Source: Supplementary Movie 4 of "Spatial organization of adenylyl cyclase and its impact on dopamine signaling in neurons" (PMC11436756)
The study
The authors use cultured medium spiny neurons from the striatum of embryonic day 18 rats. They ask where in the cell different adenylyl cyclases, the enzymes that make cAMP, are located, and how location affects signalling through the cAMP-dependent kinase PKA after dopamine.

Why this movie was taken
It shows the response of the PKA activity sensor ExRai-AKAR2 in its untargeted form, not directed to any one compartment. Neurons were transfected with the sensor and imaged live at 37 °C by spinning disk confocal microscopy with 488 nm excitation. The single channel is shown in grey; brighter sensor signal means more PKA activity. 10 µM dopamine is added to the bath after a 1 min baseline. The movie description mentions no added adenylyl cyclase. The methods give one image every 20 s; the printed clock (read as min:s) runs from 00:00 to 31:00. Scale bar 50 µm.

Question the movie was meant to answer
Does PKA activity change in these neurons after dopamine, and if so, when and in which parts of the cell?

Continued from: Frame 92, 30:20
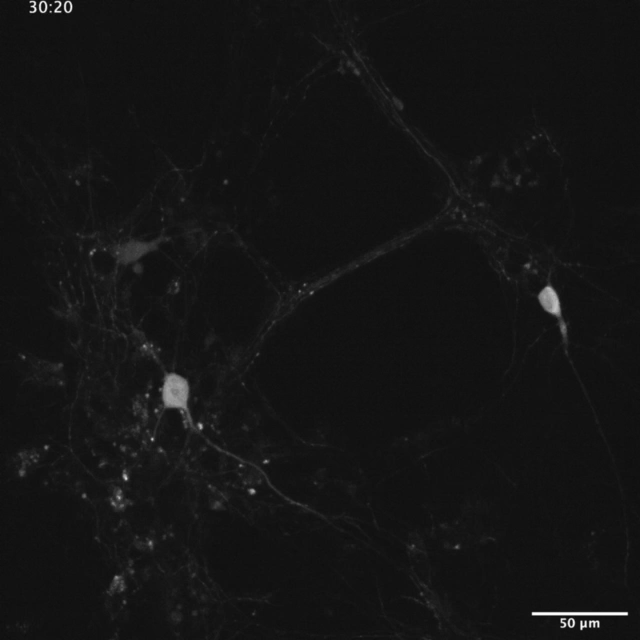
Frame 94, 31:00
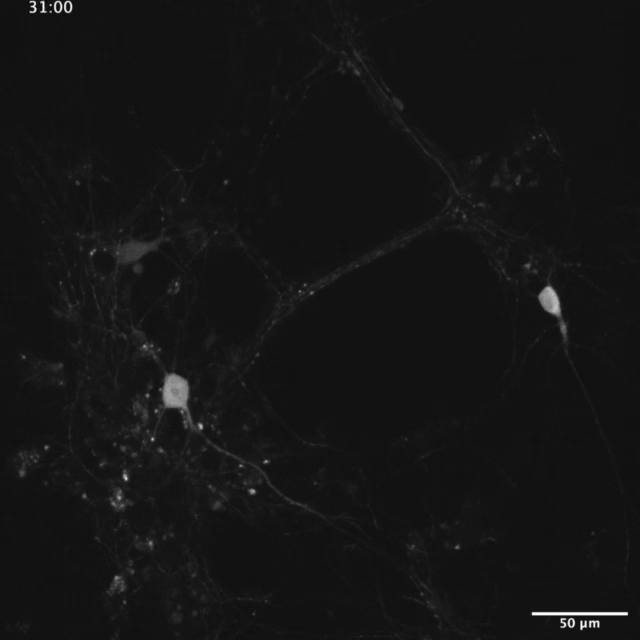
PKA activity stays near its late steady state in both responding neurons as the recording ends, about 30 minutes after dopamine. Over these 40 s neither soma changes visibly: the second bright neuron's nucleus still nearly matches its cytoplasm, the spindle-shaped neuron's remains slightly darker, and the main processes hold. Small differences among the faintest fibres are no larger than focus or noise would give, and the dim elongated cell is unchanged.

The lack of a further fall suggests that kinase and phosphatase remain close to balance, probably with cAMP production and breakdown also nearly matched. How much dopamine-driven PKA activity remains is uncertain, because bleaching and focus affect a single-channel signal and no final maximal stimulation or PKA block is shown to set the sensor's range.

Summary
Dopamine can raise cAMP through D1 receptors, Golf and adenylyl cyclase. The cAMP frees PKA catalytic subunits, while phosphodiesterases and phosphatases oppose the response. At 00:00 two neurons show moderate, fairly even somatic sensor signal, a third, elongated cell is dim, and most neurites are barely visible. The spindle-shaped neuron responds first, at 01:40 in its process and cytoplasm and strongly by 02:00. The second bright neuron and the dim cell follow at 02:00–02:40 and peak near 03:20–03:40. Cytoplasm reaches about 3.4 times baseline in the spindle-shaped neuron, 2.5 in the second and 3.2 in the dim cell. Nuclei gain far less and stand out as darker islands. Activity then falls: by 10:20–12:00 fine neurites keep about 10–20% of their gain, and the second and dim cells sit near 1.4–1.5 times baseline. A small partial return follows to about 18 min, then slow drift to 31:00. The spindle-shaped neuron keeps about 2.8 times baseline, and its nucleus climbs slowly to about twice baseline. Receptor desensitization, phosphodiesterase feedback and dopamine oxidation could each limit the response.

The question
Yes: PKA activity rises after dopamine, in neurites and in the cytoplasm of three cell bodies, beginning 20–40 s after the stated addition. Frames 01:40, 02:00, 02:20 and 03:20 show the rise, 07:40 and 10:20 the decline, and 18:20 and 31:00 the lasting signal. The dim elongated cell is not a non-responder: relative to its own baseline it responds about as strongly as the spindle-shaped neuron, but briefly. The nucleus follows in the spindle-shaped neuron; in the other two cells a small nuclear gain cannot be cleanly separated from light of the surrounding cytoplasm. Steady puncta through the rise and fall argue against focus or bleaching as the cause, though a late fade of about 15–20% limits small claims after 20 min. There is no vehicle control, D1 blocker or phosphorylation-dead sensor, so dopamine's causal role rests on timing.

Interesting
1. The spindle-shaped neuron's nucleus goes on rising for about 20 minutes while its cytoplasm does not. Slow catalytic-subunit entry, limited by PKI or nuclear phosphatases, could explain this, as could phosphorylated sensor leaking in. I am confident of the slow rise but not of its cause. A nucleus-targeted sensor, with and without PKI knockdown, would test it.

2. The cells differ more in how long they respond than in how strongly. The second and dim cells lose most of their cytoplasmic gain within about 8 minutes, while the spindle-shaped neuron keeps most of it. They may differ in receptor, phosphodiesterase or phosphatase control; DARPP-32, which inhibits phosphatase-1 once PKA phosphorylates it (PMC4596023), is one candidate. The difference is clear, but its cause is a guess. Ratiometric imaging with dopamine washout, phosphodiesterase inhibition and staining of the same cells would help.

3. Neurites lead the soma by about one frame (15–20 s) in the second neuron and by less in the spindle-shaped one, and the second neuron's neurites also fall sooner. High membrane-to-volume ratios could speed cAMP changes there. Geometry is not enough, because the spindle-shaped neuron's thin process keeps its signal for many minutes. Faster z-stacks with a cAMP sensor, and local dopamine applied to neurite or soma, could separate local production from spread.

